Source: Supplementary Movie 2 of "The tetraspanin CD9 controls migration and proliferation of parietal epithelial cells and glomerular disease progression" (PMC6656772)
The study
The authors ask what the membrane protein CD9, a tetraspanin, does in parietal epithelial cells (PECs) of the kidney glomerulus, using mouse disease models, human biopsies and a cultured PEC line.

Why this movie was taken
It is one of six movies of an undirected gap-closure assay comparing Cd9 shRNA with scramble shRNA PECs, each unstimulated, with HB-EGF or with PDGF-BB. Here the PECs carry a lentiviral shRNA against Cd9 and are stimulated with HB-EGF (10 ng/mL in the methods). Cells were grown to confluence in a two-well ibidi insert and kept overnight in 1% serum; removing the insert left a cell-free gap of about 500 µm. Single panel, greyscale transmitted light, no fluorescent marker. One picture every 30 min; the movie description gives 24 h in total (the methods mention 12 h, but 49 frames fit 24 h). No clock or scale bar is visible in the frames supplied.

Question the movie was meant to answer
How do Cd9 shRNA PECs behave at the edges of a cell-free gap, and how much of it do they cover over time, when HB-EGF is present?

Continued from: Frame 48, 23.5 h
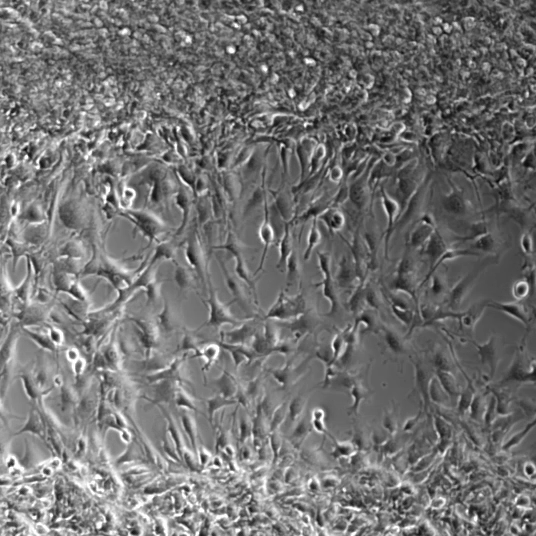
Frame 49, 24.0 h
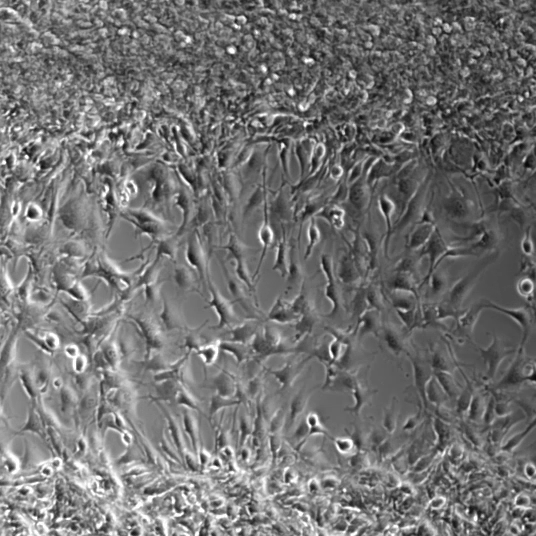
The CD9-depleted PECs end the movie still dividing and rounding, their sheets joined by a porous network rather than a closed layer. Near mid-gap, the sphere beside the upper network becomes two small, touching bodies, probably daughters. On the left, the upper rounded cell now adjoins a bubbly body; either blebbing during division or death could explain this. Near the opposite margin, one body of the pair spreads processes while the other stays round, and their tethered neighbour rounds up. Another left-hand cell also becomes a sphere, with fate unknown. The left-hand pair stays rounded, but cells everywhere change so little that this last step is probably shorter than half an hour, so that does not show slow re-adhesion.

The left openings narrow only slightly, and the larger pockets remain. Over 24 h, migration and spreading covered about 80% of the gap by 14 h; later gains brought this only to about 90%. CD9 depletion therefore did not abolish movement or division with HB-EGF. In the matching scramble movie the gap is almost filled by about 9 h and no such network remains, so closure is slower here, although that rests on one movie each.

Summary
At a free edge, released PECs polarise, protrude (probably through Rac and Arp2/3), grip through integrins and draw followers forward; HB-EGF could reinforce this through EGFR. In this movie, CD9-depleted PECs protrude by 0.5 h and advance about 35 µm per front by 3 h (taking the gap as 500 µm). From 5.5 to 11 h, bodies follow and a few leaders crawl at 35-50 µm/h, some detaching, until about 35% of the gap remains open. Cells from both sheets touch by about 11 h and form a continuous bridge by 13.5 h.

A porous network then replaces the two fronts. Probable divisions appear from 14 h and become frequent after 18 h, while rounding, retraction and tension reopen pockets that spreading cells refill. Coverage stays near 87% from 16.5 to 22.5 h, then rises slightly. At 24 h the layer is joined but still perforated.

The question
With HB-EGF, Cd9 shRNA PECs invade from both edges (3.0-11.0 h), partly as attached sheets and partly as loosely connected or detached leaders, then bridge the gap (13.5 h). They cover about 14% by 3 h, 43% by 7.5 h, 65% by 11 h, 80% by 14 h, 87% by 16.5 h and 90% by 24 h. Very thin lamellae are hard to tell from bare substrate, so the late values could be 5 points off either way.

The companion movies put this in context. Scramble PECs with HB-EGF cover over 90% by 7.5-8 h and fill the gap by about 9 h; unstimulated scramble PECs fill it by about 10 h. Unstimulated Cd9 shRNA PECs cover about 64% by 11 h and also end as a perforated network. Slower, more porous closure therefore goes with Cd9 knockdown, and HB-EGF does not restore the scramble pace. Its own effect looks small in both backgrounds, so a blunted response is not shown. Each condition is one movie, with different gap widths and sheet densities; replicates and confirmed knockdown are needed.

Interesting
First, probable divisions cluster after about 14 h in the newly spread zone. Low-serum release, HB-EGF or lost crowding could trigger cycling; bright spheres and pairs also appear in the unstimulated Cd9 shRNA movie, so added HB-EGF is not required. I am confident that many cells divide, but not of the cause. A FUCCI reporter or EdU, with EGFR inhibition and matched controls, would test it; mitomycin C would measure division's effect on closure.

Second, the crowded interiors stay dense and shift only about 15-20 µm toward the gap, while the invading zone thins into strands and smooth-edged holes. Scramble sheets instead refill the zone densely. Followers may be poorly coupled to leaders after CD9 loss, or contractility may exceed adhesion. The pattern is clear; the mechanism is a guess. Junction staining, traction microscopy and mild ROCK inhibition could separate these.

Third, some cells round and re-spread without visible daughters, and some bright pairs appear 40-50 µm from a presumed mother. This could reflect reversible contraction and sliding along persistent adhesions. Confidence is low at 30-min intervals; imaging every 2-5 min with H2B and LifeAct reporters would resolve it.

